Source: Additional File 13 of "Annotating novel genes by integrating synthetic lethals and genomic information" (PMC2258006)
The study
The authors use a statistical model to pick, from synthetic lethality screens in budding yeast with arp1 and jnm1, candidate genes that may act in migration of the mitotic spindle. They then delete candidates one at a time and film living cells to test them.

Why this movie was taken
It belongs to the assay of spindle integrity and elongation, and shows one anaphase cell lacking the candidate gene she1 (YBL031W); Additional File 12 is the matching wild-type cell. CFP-Tub1 (tubulin) labels the elongated anaphase spindle. The strains also carry Kar9-YFP, but the caption mentions only the CFP label; the frames are a single greyscale panel, probably the CFP channel alone. Fluorescence microscopy; by the methods, each frame is a maximum projection of 5 focal slices 0.4 µm apart. There are 10 frames at 10 s intervals. No clock or scale bar is visible, and the pixel size is not given.

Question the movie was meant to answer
What are the shape and behaviour of the anaphase spindle over time in a cell without she1?

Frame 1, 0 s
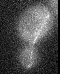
This budding yeast cell is in late anaphase: its spindle already spans mother and bud, with CFP-Tub1 running as one thin line from the far side of the large mother, through the neck, to the tip of the smaller bud. The bright spots at the two ends are probably the spindle poles, where microtubules are nucleated from spindle pole bodies in the nuclear envelope and most kinetochore microtubules have shortened. Between them, a few interpolar microtubules from opposite poles overlap at the midzone. In other work, kinesin-5 motors slide these apart while crosslinkers such as Ase1 hold the overlap together, and dynein pulling on cytoplasmic microtubules helps bring the spindle into the bud. The diffuse haze is mostly unpolymerised tubulin.

This cell lacks She1, which other studies place on spindle microtubules and link to dynein regulation. The test is whether its long spindle stays straight and intact, or bends, breaks or collapses.

For now the spindle appears continuous but not quite straight, turning slightly at the neck. The strongest stretch lies just on the mother side and could be midzone overlap; the fainter stretches on either side may hold fewer microtubules or lie out of focus, so I would not call a break.

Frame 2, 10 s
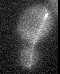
The spindle stays intact over these 10 s and does not measurably lengthen: both poles remain near the far ends of mother and bud, and CFP-Tub1 can be followed between them, faintly through the bud. The mother pole has moved toward the cell interior by only about 2% of the spindle's length, close to the error of locating it, while the bud pole and the turn at the neck held their places. So no active pull needs to be assumed yet, and no cytoplasmic microtubule is resolved.

The mother pole is now a compact, much stronger spot, as expected where microtubules converge on a spindle pole body. Ten seconds is short for that much new polymer, so the pole has more likely come into focus. The strong stretch beside the neck looks dimmer, but the whole cell has bleached by about 15% and this stretch still stands out from the haze as before. It also lies close to the middle of the spindle, so it could still be midzone overlap, though only a midzone marker would show that.

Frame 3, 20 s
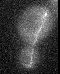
The spindle still holds together without elongation: the pole-to-pole distance is the same to within about 2%, with the mother pole shifted only slightly toward the far end of the mother. What changes is its course. CFP-Tub1 now follows a gently wavy path, with a small jog just below the mother pole and another before the neck. A bundle of only a few interpolar microtubules is flexible, so sliding forces or pushes at the poles could bow it, but the jogs are close to the noise.

The bud half is now easier to follow, probably because more of it is in focus. The mother pole is slightly weaker, but about in step with bleaching of the surrounding haze, so it gives no sign of polymer loss. As in the earlier frames, the filament in the bud turns sideways just before the bud pole. Tubulin now spreads a little further along the bud tip from that turn and could be a cytoplasmic microtubule touching the cortex, if it persists. The signal dips at the neck, but the two sides line up, so I would not call a break.

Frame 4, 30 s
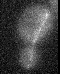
The spindle keeps its length and stays in mother and bud, with no sign of collapse or recoil. If it had snapped, the halves should spring apart or shrink toward their poles, yet CFP-Tub1 still runs along almost the same path from the mother pole to the neck and on into the bud. The jogs I noted at 20 s, below the mother pole and before the neck, have gone, so they were probably noise or brief flexing rather than lasting kinks. The turn at the neck remains, and so does the small sideways turn just before the bud pole.

The bud pole lies within its scatter over the earlier frames, so I see no swivelling. The faint tubulin beside it has not persisted, so my suggested cytoplasmic microtubule there is unsupported.

Only the bud half and its pole have become fainter and more diffuse, most likely by leaving focus. The mother half stands out from the cytoplasmic haze as well as before, so there is no sign that the bundle is losing microtubules.

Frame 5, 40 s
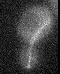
The spindle now bends clearly, the largest change so far. The outer end of its mother half has moved along the mother's side wall toward the neck by roughly an eighth of the spindle's length, while the bud pole has stayed at the bud tip. The turn is not concentrated at the neck: CFP-Tub1 leaves the neck somewhat less obliquely than before and follows a smooth arc through the mother. It may turn up along the side cortex at its end, where it blurs and no compact pole is visible.

The bud half and the stretch in the neck have moved too, slightly toward the opposite side, and the small turn before the bud pole has almost straightened. So the bundle is responding along its whole length, not only at the mother pole.

The visible path is about 7% shorter, but without that pole I cannot tell shortening from tilt. The filament still runs through the neck, so this looks like bending rather than breakage. Dynein could be dragging the mother pole along the cortex, and other work finds cortical dynein hyperactive without She1. That work also finds that She1 crosslinks interpolar microtubules, and that metaphase spindles lacking this activity bend even without dynein [PMC5584168], so a weaker bundle may be buckling under ordinary loads.

The bud half is sharper, probably because it is back in focus. Tubulin again flares to both sides of the bud pole, which revives the cytoplasmic microtubule idea I set aside at 30 s.

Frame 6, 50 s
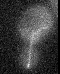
The spindle keeps bending in the same direction without breaking. The outer part of its mother half has moved further along the side wall toward the neck, while the stretch nearer the neck bows slightly into the mother's interior. CFP-Tub1 now leaves the neck almost in line with the bud half, then curves sharply toward the side cortex, so the bend has shifted from the neck itself into the mother.

Because the swing continues and the bud half stays put, a force acting on the mother side is more likely than passive jitter. Dynein pulling a cytoplasmic microtubule along the cortex could drag the mother pole this way, and a long spindle under compression would bow similarly. Neither that pole nor the microtubule is resolved, so I cannot choose or measure shortening; the upward hook I suggested at 40 s is not clear now.

The bud pole is compact and aligned with the spindle. Its side flares have gone, so any cytoplasmic microtubules there were short-lived, or the flares were noise.

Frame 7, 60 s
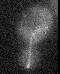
The swing of the mother half has slowed: its outer part still reaches the side wall at about the same place, while the bud pole stays at the bud tip. What changes is the bend. CFP-Tub1 now runs almost straight from the bud pole through the neck, then turns more abruptly just inside the mother, with a small bright spot at the turn. A smooth bow is becoming more like a kink, as could happen where a thin bundle is locally weak or pressed hardest, though the spot is close to the noise.

Beyond the turn, tubulin spreads into a broad, blurred band instead of one line. The filament may have moved while the focal slices were taken, so the projection records several positions, or it may have left focus. Splaying or loss of interpolar microtubules is also possible. The band still meets the kink, and the bud half has not recoiled, so I see no clear break. The mother pole remains unresolved, so shortening cannot be judged.

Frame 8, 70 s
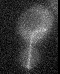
The spindle remains bent but continuous, and its mother half has regained a more coherent course. CFP-Tub1 runs from the bud tip through the neck, then curves over to the mother's side wall. The bright spot at the turn has gone and the bend is rounder, so the kink I suggested at 60 s was probably noise or brief flexing. The broad band has also gathered, to about two-thirds of its width, which favours movement or defocus at 60 s over lasting splaying or microtubule loss.

The mother half now ends in a brighter spot beside the side cortex, slightly nearer the neck than a weaker one at 60 s. This could be the mother pole, held there by dynein pulling on an unresolved cytoplasmic microtubule. If so, the visible spindle path is about a sixth shorter than at the start, and all of that loss is in the mother half. Tilt of that half out of the focal plane could account for much of it. The fast swing is over, but the spot's small step suggests that the end is still creeping toward the neck.

The bud pole stays at the tip but looks less compact, with faint flares again too weak to call microtubules.

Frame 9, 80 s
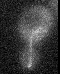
The spindle remains bent and in one piece, but the mother half has lost its sharp outline again. CFP-Tub1 still leaves the neck and turns toward the mother's side wall, now as a broad, blurred band that is strongest partway along and fades before the cortex. The spot beside the cortex that I took for the mother pole at 70 s has not persisted there, so that identification, and the shortening I inferred from it, are weaker. The pole may have moved inward, which would fit a lost cortical pull or a shortening spindle, or it may simply have left focus.

The bud half has shifted slightly toward the side to which the mother half bends, most clearly near the bud tip, so it now turns a little just before its pole. That pole is brighter and set obliquely, perhaps swivelling while the filament flexes. The bud stretch is faint midway but lines up on both sides, and neither half has recoiled, so I see no break.

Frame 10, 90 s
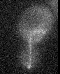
The spindle ends the movie sharply bent but apparently still in one piece. Its mother half has crept a little further toward the neck, and CFP-Tub1 now rises straight from the neck and turns almost at a right angle toward the side wall. Tubulin is again concentrated toward that cortex, as at 70 s, so the mother pole was more likely out of focus at 80 s than moved inward. A pole held there would fit dynein pulling on a cytoplasmic microtubule, but neither is resolved, and buckling remains possible.

The turn itself is faint, as it has been since 60 s, so a local break there cannot be excluded. The bud half keeps its full length and is nearly straight again, with its pole still at the tip, so it at least has not recoiled.

Over 90 s, this she1-deleted cell's spindle bends on the mother side and does not elongate. If the visible mother end is the pole, the poles are now nearly a third closer together. The matching wild-type spindle stays nearly straight through mother and neck for the same 90 s, so the contrast fits a less rigid spindle without She1, but it rests on one cell of each.

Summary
In budding yeast anaphase, interpolar microtubules overlapping at the midzone hold the poles apart. In other work, kinesin-5 slides them, Ase1 crosslinks them, and dynein pulls the poles through cytoplasmic microtubules. Here CFP-Tub1 shows a thin spindle already spanning mother and bud at 0 s. Through 30 s it stays long and nearly straight, turning slightly at the neck, with the pole-to-pole distance steady to about 2%. Between 30 and 50 s the outer mother half swings along the mother's side wall toward the neck, while the bud half shifts slightly the other way and straightens. By 50 s the spindle curves sharply inside the mother. The end then only creeps; the mother half blurs at 60 and 80 s and is more coherent at 70 s. At 90 s the spindle turns almost at a right angle. The bud pole stays at the bud tip throughout. Dynein dragging the mother pole, or a weakly crosslinked bundle buckling, could explain this, but no cytoplasmic microtubule is resolved.

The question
Largely answered for this cell. Without She1, its anaphase spindle is long, thin and nearly straight at first (0–30 s), then bends strongly on the mother side (40–90 s), while the bud half stays almost straight. It does not elongate. The matching wild-type spindle stays nearly straight through mother and neck for the same 90 s, with only its bud end wavering, so the she1Δ spindle looks much less rigid. The frames at 20, 50, 70 and 90 s show the change best. Continuity is less certain: the bend is faint from 60 s on, so a local break there cannot be excluded, and the mother pole is not reliably resolved after 30 s. One cell of each strain cannot show that losing She1 causes the bending; that needs more cells.

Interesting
1. The apparent mother end moves along the side wall toward the neck by nearly a third of the spindle's starting length, most of it within 20 s, while the bud pole stays put. The movement is fairly sure, the cause a guess. Loss of She1 makes cortical dynein hyperactive, but She1 also crosslinks interpolar microtubules, and metaphase spindles lacking that function bend without dynein [PMC5584168]. That paper proposes that the crosslinking is switched off in anaphase, so neither cause can be assumed here. Test: label spindle poles (Spc42) and brighter microtubules in *she1Δ*, *she1Δ dyn1Δ* and *she1-ΔN126* anaphase cells; the last keeps dynein regulation but shows the metaphase bending.

2. From 20 to 90 s the end-to-end distance falls by nearly a third and the visible path by about a sixth to a fifth, all of it in the mother half. Bending alone therefore does not account for the whole approach of the two ends. Either the mother half tilts out of focus, by about 45° on average if tilt explains all of it, or it shortens. The filament does not fade relative to the cytoplasmic haze, which favours tilt, with low confidence. Test: track both poles in three dimensions and measure filament length.

3. The bend shifts from the neck into the mother, leaving the neck stretch straight. The neck may confine the bundle, or the mother half may be locally weaker. The shift is fairly clear, its meaning uncertain. In both this cell at first and the wild type, a stronger stretch lies on the mother side of the neck near mid-spindle and could be midzone overlap. Test: mark the midzone with Ase1 and map curvature, then cut the bundle by laser to see whether it was under compression.

